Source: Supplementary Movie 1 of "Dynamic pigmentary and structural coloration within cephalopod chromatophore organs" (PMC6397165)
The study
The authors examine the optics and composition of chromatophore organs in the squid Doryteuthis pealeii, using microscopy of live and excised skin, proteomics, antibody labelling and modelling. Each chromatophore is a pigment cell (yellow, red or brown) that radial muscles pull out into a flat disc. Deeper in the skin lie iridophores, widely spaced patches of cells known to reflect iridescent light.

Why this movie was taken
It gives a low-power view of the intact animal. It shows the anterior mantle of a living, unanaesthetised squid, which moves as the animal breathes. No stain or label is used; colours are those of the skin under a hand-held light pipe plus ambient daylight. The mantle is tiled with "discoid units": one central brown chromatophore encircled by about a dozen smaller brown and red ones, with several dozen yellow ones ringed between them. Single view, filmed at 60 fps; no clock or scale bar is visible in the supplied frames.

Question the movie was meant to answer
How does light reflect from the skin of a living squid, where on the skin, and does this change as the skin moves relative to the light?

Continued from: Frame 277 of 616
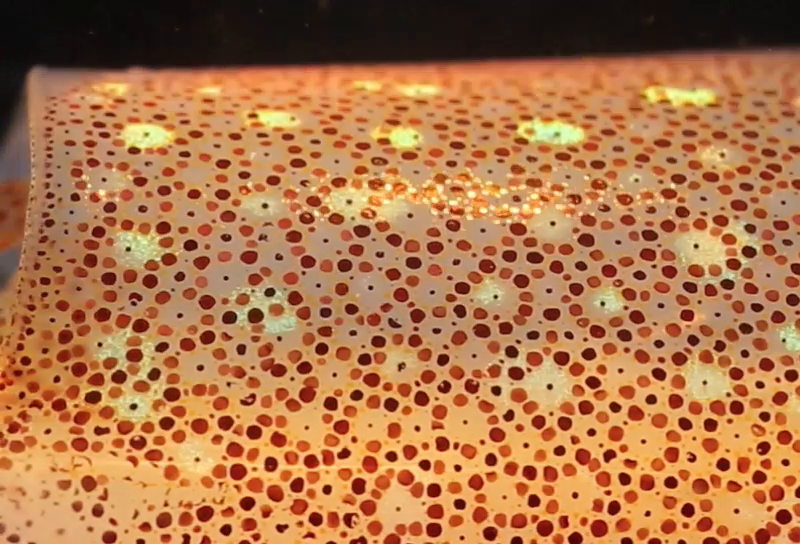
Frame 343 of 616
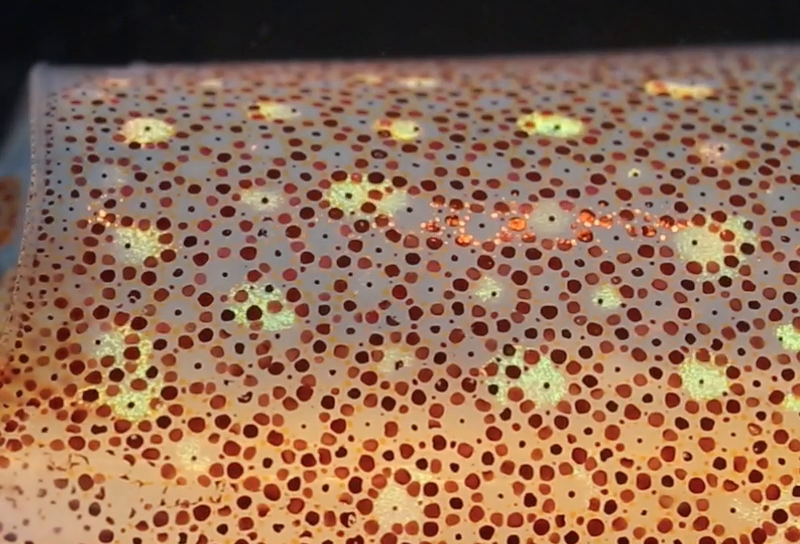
The ring chromatophores now return orange-red light rather than gold, while the discs that glow keep their size over 1.1 s. The mantle sinks and refills once in this time, its rear shoulder travelling about one sac diameter each way. The glint band first moves away from the shoulder and extends rearward while still golden, as the mantle sinks. It does not return when the mantle rises; instead, as the lamp's warm light eases, it thins from its front end. Breathing alone therefore does not set its place. The survivors outline a retracted central cell, leaving its pale surround dark, and a few sacs glow across much of their disc. This favours light returned through pigment, from within or beneath the chromatophore, over simple gloss from the skin surface. Reduced overexposure or a redder lamp fringe could also deepen the colour, so it is not proof.

The presumed iridophores diverge by orientation. Beside the band, one patch turns from pale to bright, granular yellow-green as its overlying chromatophores lose their glints, and camera-facing patches strengthen, with sacs interrupting their shine. Shoulder patches fade gradually toward yellow or cream. A changed light angle best explains these opposite trends, although weaker scattered warm light adds contrast.

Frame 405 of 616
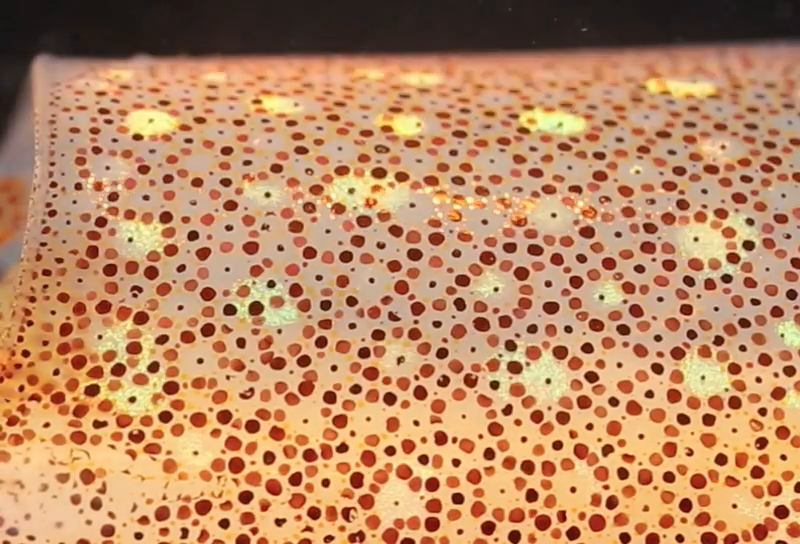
The ring chromatophores pass their shine to one another and back over this 1.0 s, in time with one breath. As the rear shoulder sinks by about one sac diameter, the glints slide away from the shoulder, leaving some cells around the retracted central cell and lighting the next ring cells. As it rises again, they return and overshoot toward the shoulder, reaching cells over the neighbouring iridophore patch while the rear end fades. Breathing tilt could therefore drive part of this swing, but the lamp brightens during the return and cannot be separated from it.

The glinting discs keep their size, while the small brown cells elsewhere in the rear shrink to their smallest yet, then partly recover, so a few radial muscles are still easing and tightening.

As warm light floods back, many glints turn from orange-red to gold, so lamp brightness or exposure explains part of the earlier reddening. Yet at least one sac keeps an orange glow across much of its disc while nearby specks look paler. That contrast still favours light filtered through pigment in that cell.

The presumed iridophores respond late: shoulder patches brighten to yellow-green with the returning light, while several camera-facing patches pale against warmer skin, consistent with different orientations plus scattered light.

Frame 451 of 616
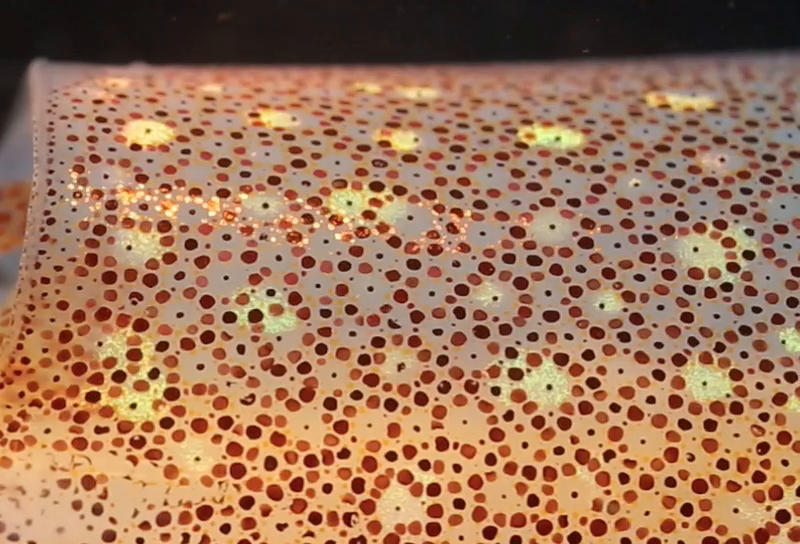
The ring chromatophores hand their glitter toward the mantle's front edge over this 0.77 s, again with no visible change in the size of the glinting discs. For about half the interval, strengthening warm light turns the same band golden without extending it much. Then, with the front of the mantle sunk and the rear following, about one sac diameter each, the light recedes and the band broadens away from the shoulder. A separate group lights near the front edge, and the two join into a long trail. Rear chromatophores around the retracted central cell then go plain, including sacs that had glowed orange-red, so that glow also depends on angle. The sinking skin is large enough to matter, though lamp movement changes the light at the same time.

Many specks lie between the large red and brown discs, so the small yellow chromatophores probably glint too. Gloss from the skin surface is not excluded.

The presumed iridophores change far less. Shoulder patches stay bright but shift slightly toward yellow, and the large camera-facing patch at the rear keeps its shine as its skin cools. This suggests their platelets return light over a broader or different range of angles.

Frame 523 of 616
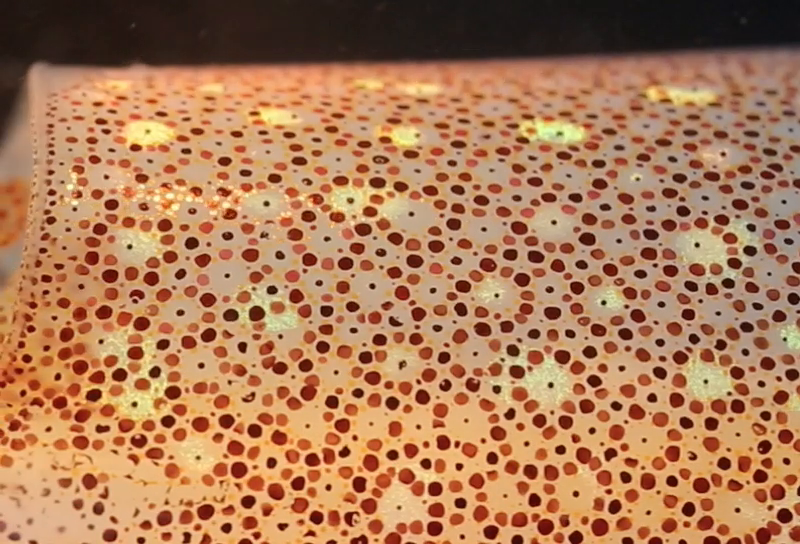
The ring chromatophores lose part of their glitter over this 1.2 s, with no visible change in the size of the glinting discs. The mantle takes most of a breath: the shoulder rises by about one sac diameter during the first half, then sinks, its front part first. Within about 0.4 s, as it rises, the glint band slides toward the shoulder and its rear part fails, so brown and red sacs behind the iridophore patch, which had carried orange-red light, go plain. As the front of the mantle sinks again, the remaining band spreads a little away from the shoulder onto neighbouring cells, then thins at the end. The skin is by then somewhat warmer and brighter than at the start, so the glints again follow angle rather than light strength. With lamp brightness changing only modestly here, breathing tilt is a likely contributor to this swing, though small lamp movements remain possible.

The presumed iridophores stay visible throughout. Some shoulder patches drift back from yellow toward green, probably through a small shift in interference angle, while the patch under the fading band and several camera-facing clusters pale slightly, partly against the warmer skin. Their persistence supports a wider range of favourable angles than the chromatophore glints have.

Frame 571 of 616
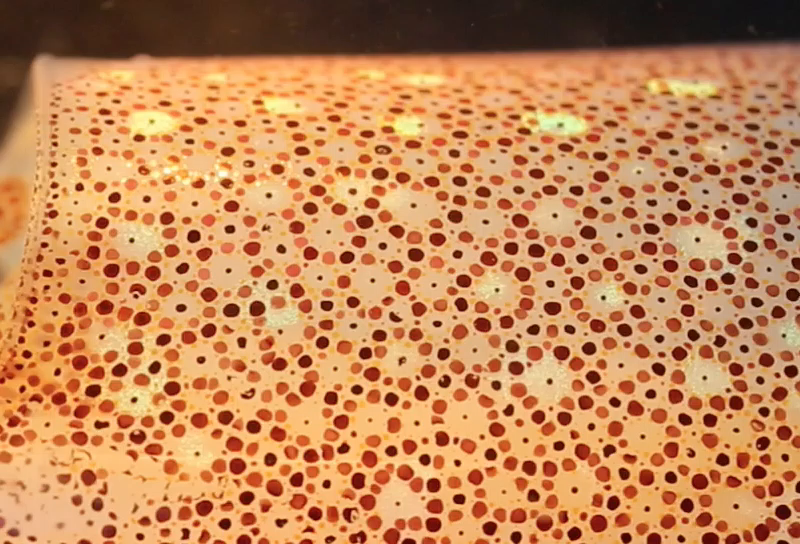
The ring chromatophores lose and regain their glitter at a new place over this 0.8 s, with no visible change in the size of the discs beneath. The remaining orange-red glints almost vanish within 0.13 s and stay away for roughly another 0.15 s, although the skin is slightly warmer. This happens as the mantle finishes sinking. As it then slides toward its front edge and rises by about one sac diameter, the glints return as a short, pale golden row nearer the shoulder, over different ring cells, under spreading warm light. Once formed, the row stays on the same cells while the skin carries them along. Breathing and the lamp could both have set the new angle. The paler hue again suggests lamp strength or exposure affects glint colour; gloss from the skin surface is not excluded.

The presumed iridophores lose contrast mainly where they face the camera: their greenish grains fade toward cream, and the yellow patch at the old band's rear end almost merges with the skin. The larger shoulder patches stay yellow to green under the same flood. Their tilt probably still favours this angle, though strong reflectors would also resist washing out by scattered light.

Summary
The mantle skin combines muscle-controlled pigment with two sets of reflections while the animal breathes. The mantle sinks and refills about every 1.4 s (roughly 44 breaths per minute), moving the shoulder by about one ring-sac diameter. The front edge sinks about 0.3 s before the rear.

Over about 9.5 s the large ring discs kept their size (median area within about 5%), so the changes in shine needed no visible muscle action. A small minority of half-retracted brown cells, mostly toward the rear, did change: some grew by half or more in area by about 3.1 s (frame 187) and had shrunk again by about 6.2 s (frame 373).

Small glints on or beside ring chromatophores formed a narrow band that moved over the skin. They spread rearward by 1.3 s (frame 77), nearly failed around 2.1 s, returned near the mantle's front edge by 3.1 s (frame 187), lit more rearward cells by 4.6 s (frame 277), and formed a short row nearer the shoulder by 9.5 s (frame 571).

The presumed iridophores stayed in fixed patches. The rearmost shoulder patch faded over about 0.1 s near 2.1 s, as the lamp's light left that skin, and regained its shine by about 3.1 s. That is too quick for platelet remodelling, which in squid generally takes seconds or longer.

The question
The movie answers partly. It clearly shows two reflection patterns: broad, fixed patches, probably iridophores, and fine glints at chromatophores. Within the band the glints avoid open pale skin. Between frames 77, 187, 277 and 571, glints appear over different cells whose discs have not changed, so the angle of light on the skin matters as well as its strength. Patches persist over a wider range of lighting but change in brightness and hue, partly through camera overexposure.

Lamp and skin both moved. The lamp clearly drove the large changes in brightness. Between about frames 270 and 520 the glint band also tended to move away from the shoulder as the front of the mantle sank, and back as it rose. That is consistent with breathing tilt, but covers only about three breaths and cannot be separated from lamp movement.

This movie alone cannot prove that chromatophores themselves reflect. Particles drift past the mantle, so the squid is probably under water, where surface gloss should be weak, and the orange-red glints around frame 343 favour light passing through pigment. The study's second movie adds support: in excised skin without its outermost layer, yellow, red and brown cells still flash within their own outlines as the light is swept.

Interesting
1. Most discs stay steady while a few small brown cells pulse independently of the glints. In another squid, miniature oscillations occur under steady patterns and stop when the nerves are cut (PMC3069962), so these cells may be receiving low-rate motor drive. I am confident of the size changes, not of their cause. Recording from chromatophore nerves, or cutting them, under steady light could test it.

2. Bright patches occupy only some discoid units, often around a retracted central cell, and expanded sacs interrupt them. The central cell may act as a shutter over an iridophore patch, and the two might be positioned together in development. Screening is likely; the developmental link is speculative, and patches angled away from the light could be missed. Imaging many units from several angles, during stimulated expansion and through growth, would test both.

3. Many glints lie between the large discs, probably at yellow chromatophores, so all three colour classes may reflect. The excised-skin movie makes this likely, but which layer of each organ reflects is unknown. Polarised-light imaging and spectra from single submerged cells, under a fixed lamp with controlled tilt, could separate surface gloss from reflection within the cells.

